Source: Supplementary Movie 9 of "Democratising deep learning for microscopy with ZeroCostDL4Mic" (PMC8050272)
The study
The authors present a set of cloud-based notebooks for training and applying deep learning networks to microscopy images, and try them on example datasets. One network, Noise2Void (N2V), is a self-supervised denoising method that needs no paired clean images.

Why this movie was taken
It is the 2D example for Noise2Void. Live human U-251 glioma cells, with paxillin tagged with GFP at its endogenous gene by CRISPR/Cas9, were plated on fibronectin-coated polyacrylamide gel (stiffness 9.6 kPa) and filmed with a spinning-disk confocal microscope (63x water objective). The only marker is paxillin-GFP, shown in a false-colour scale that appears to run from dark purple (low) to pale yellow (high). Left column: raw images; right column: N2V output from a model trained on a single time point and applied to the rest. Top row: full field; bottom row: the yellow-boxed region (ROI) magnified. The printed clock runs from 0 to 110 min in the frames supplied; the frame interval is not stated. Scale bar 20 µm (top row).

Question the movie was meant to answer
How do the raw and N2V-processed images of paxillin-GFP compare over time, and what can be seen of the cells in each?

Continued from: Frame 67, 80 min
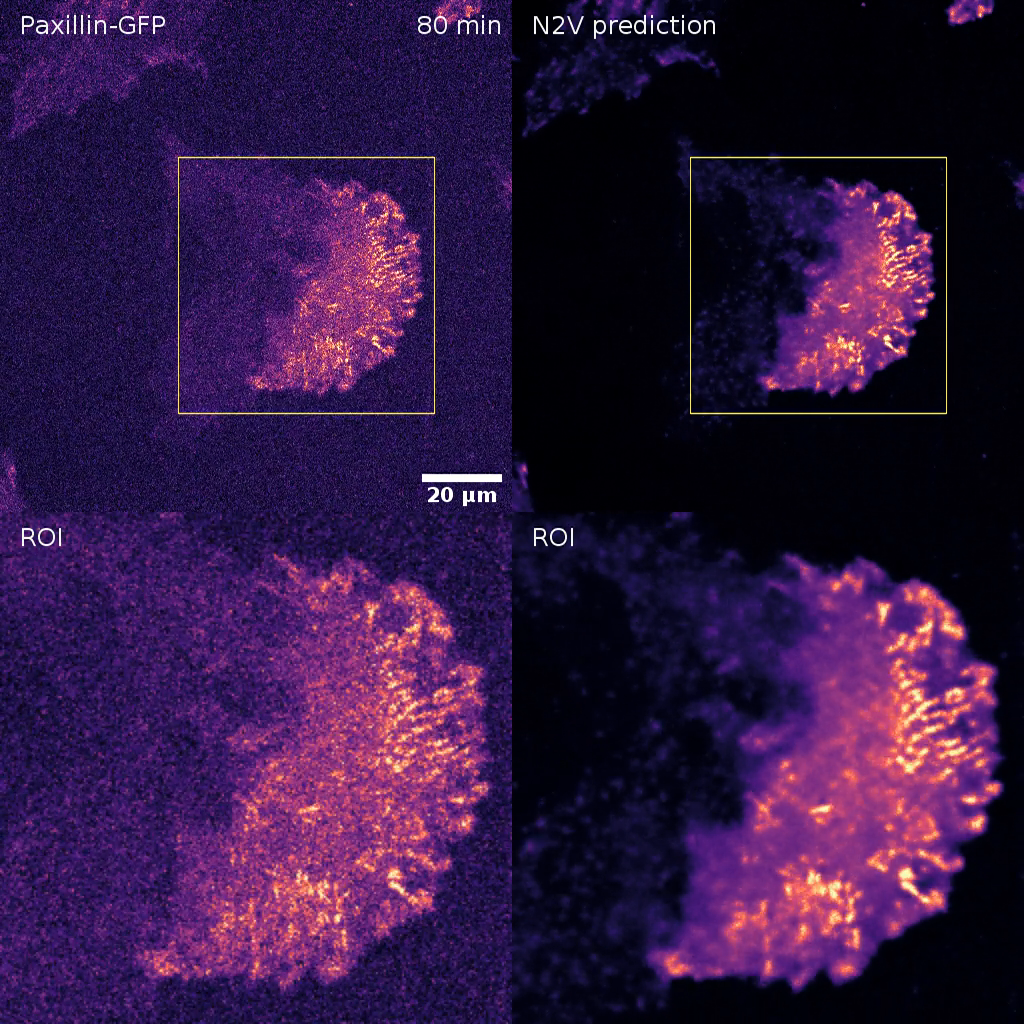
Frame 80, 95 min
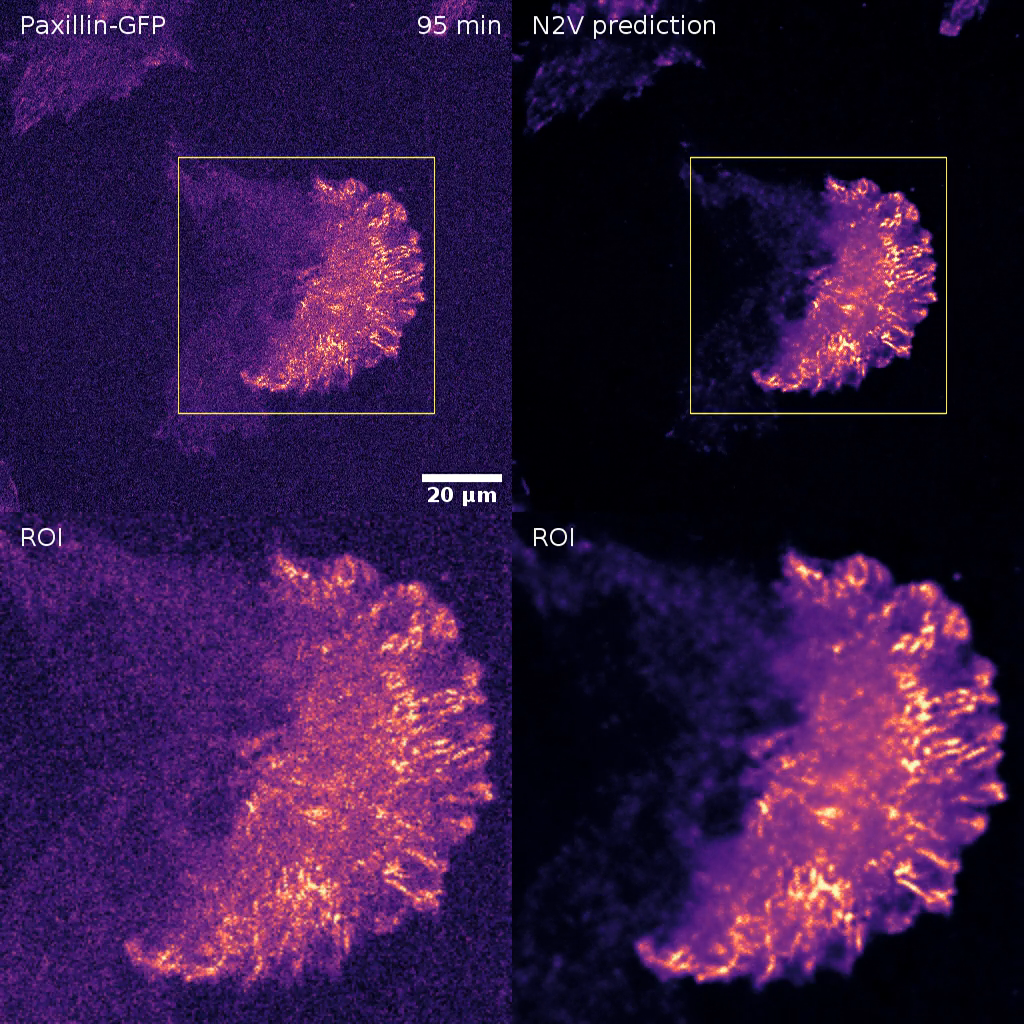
The central cell is re-gripping at both ends of its front while the outer flank stays nearly balanced. By 85 min the upper lobe's tip had regained a bright paxillin cluster, and it holds there, reversing the earlier loss. The lower corner has crept about 2 µm sideways behind a nearly continuous rim of streaks, yet the flank edge gains only about 0.5 µm. Between the two, the stretch just below the lower flank has pulled back in by about 2 µm, so its recent advance did not last. The pair of long radial streaks on the lower flank kept their places, probably because they are still coupled to actin and the gel.

Turnover remains local. The isolated plaque beside the upper loop shrank from about 90 min to a small remnant, while new clusters formed just inside the loop and a central plaque stayed put. Rear streaks are sharp again in the places they held before, so those adhesions had not all been lost.

The hazy sheet has pushed its lower arm out and nearly closed the upper gap behind the crescent. Its closer continuity with the crescent keeps both overlap and a single cell possible.

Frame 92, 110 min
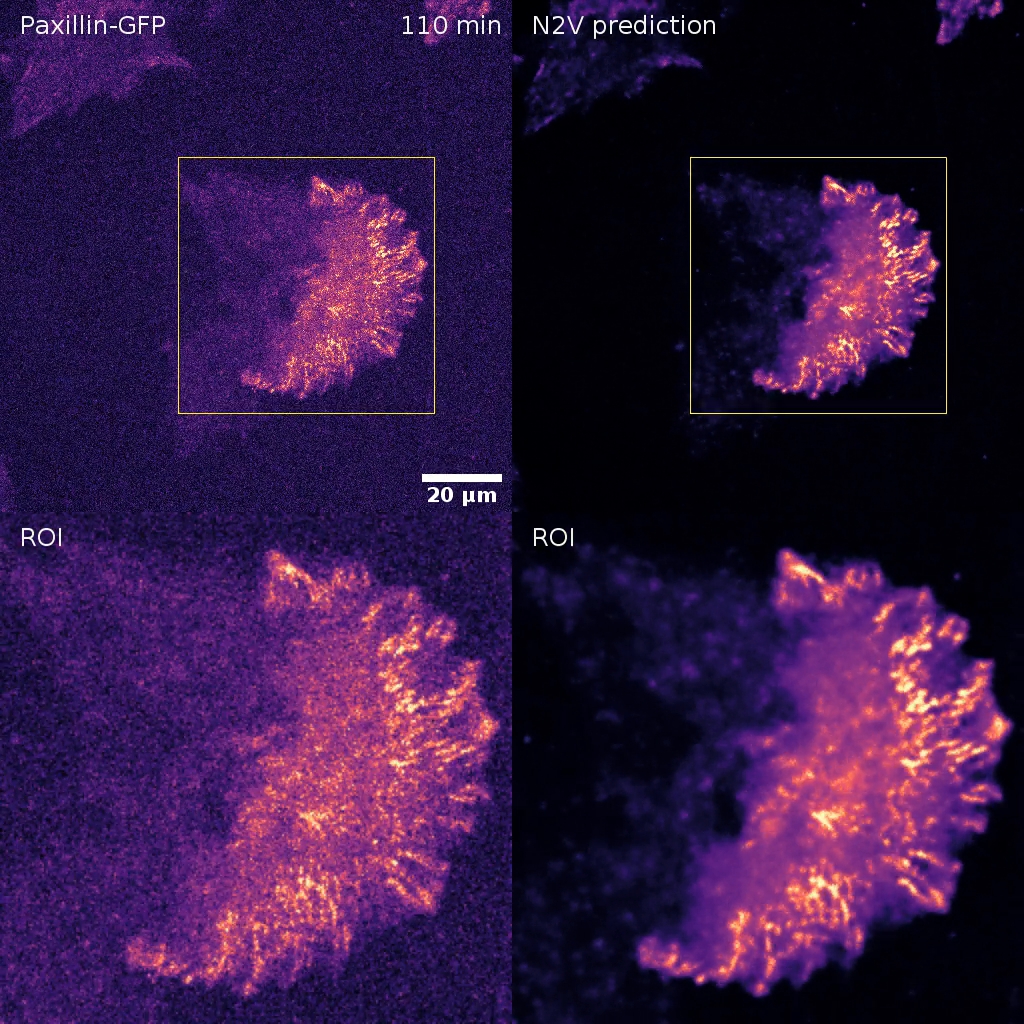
The central cell keeps its anchorage while rearranging where along its front it grips. By 100 min the loop at the upper margin has flattened into small scallops, and the lobe's tip cluster then consolidates into a thicker streak. Adhesions along the upper flank join the dense band behind the margin, while the edge outside them draws back by about 1 µm: a notch already present there deepens, and a point tipped with bright paxillin protrudes beside it. Probably protrusion is failing locally while the older adhesions behind it hold. The lower rim breaks from a nearly continuous line into separate inward-running streaks with concave edge between them, suggesting the same shift. The central plaque persists and gains paxillin, and the remnant beside the former upper loop grows again as a thin streak in its old place.

The hazy sheet is mainly retracting. Its upper arm has pulled in by roughly 10 µm toward the crescent; its lower arm has thinned and drawn in its outer tip by a few micrometres, yet reaches about as far below the crescent as before. A trailing rear of this cell would do this, but so could a neighbour releasing its own edge, so its identity stays open. The raw image shows the upper retraction clearly; the sheet's granular texture after N2V is less certain.

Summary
Paxillin joins integrin adhesions that link fibronectin on the gel to actin. In migrating cells generally, actin pushes the front out over new adhesions, while myosin-driven actin flow elongates some and contraction helps release those at the rear. At 0 min the central glioma cell gripped mainly along its convex margin. By 20 min its concave side had lost most of its paxillin, including a corner drawn into a spike at 10 min, leaving a crescent. Its outer flank advanced about 5 µm by 50 min, with a brief stall at 20–30 min, but only 1–2 µm more by 110 min. Turnover was local: the lower corner withdrew at 25–30 min and re-extended by 40 min, long inner plaques disassembled at 30–40 min, the lower front filled out and drew back repeatedly, and the upper lobe lost adhesions by 65 min and regained them by 85 min. From about 45–50 min the flank held a band of radial adhesions, probably with contraction nearly balancing protrusion. A dim sheet behind the crescent spread and retracted; its identity stayed unresolved.

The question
The movie answers this partly. N2V suppresses the grain, and the flank streaks, inner plaques and upper loop stand out more clearly, in the same places as in the raw images. The main changes, such as rear loss by 20 min and the flank band, are visible in both, so N2V did not invent them. The single-time-point model shows no general decline later on. It does not rescue soft, noisy frames: at 0 and 60 min, and less so at 80 min, the N2V streaks are broader than in frames minutes away, which could pass for adhesion turnover. The dim sheet is easier to follow in the raw images; N2V usually shows it at only about 70% of its raw contrast relative to the crescent, and its granules are unconfirmed. Each frame appears contrast-stretched separately, so bleaching cannot be judged. Without a clean reference, neither fine-detail accuracy nor intensity fidelity can be judged.

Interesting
First, the flank nearly stalled while its deep adhesion band persisted (50–110 min), and by 80 min the band's inner ends had merged. The adhesions may hold a contractile actin arc that balances protrusion. The link is loose, because bright streaks also stood behind the edge at 0–10 min while it advanced about 2 µm. Adhesion length alone does not report force either: in U2OS cells adhesions elongate at the normal rate with tension reduced by 75% (PMC3726642). Imaging actin and myosin with traction forces, then mildly inhibiting myosin, would test it.

Second, the dim sheet moved with the crescent's rear yet sent out arms of its own. It could be a low-expressing neighbour, perhaps overlapping, or a poorly adherent part of the same cell. I am undecided. A membrane dye, a nuclear label and z-stacks would separate these.

Third, paxillin repeatedly surrounded dark centres, in the lobe at 0 min, near the upper margin at 50–95 min and on the lower flank from 65 min. These may be podosome-like rosettes or adhesions around small ruffles. The loops are visible in raw data; their nature is uncertain. Labelling actin, cortactin and Tks5, with a gel-degradation assay, would help.

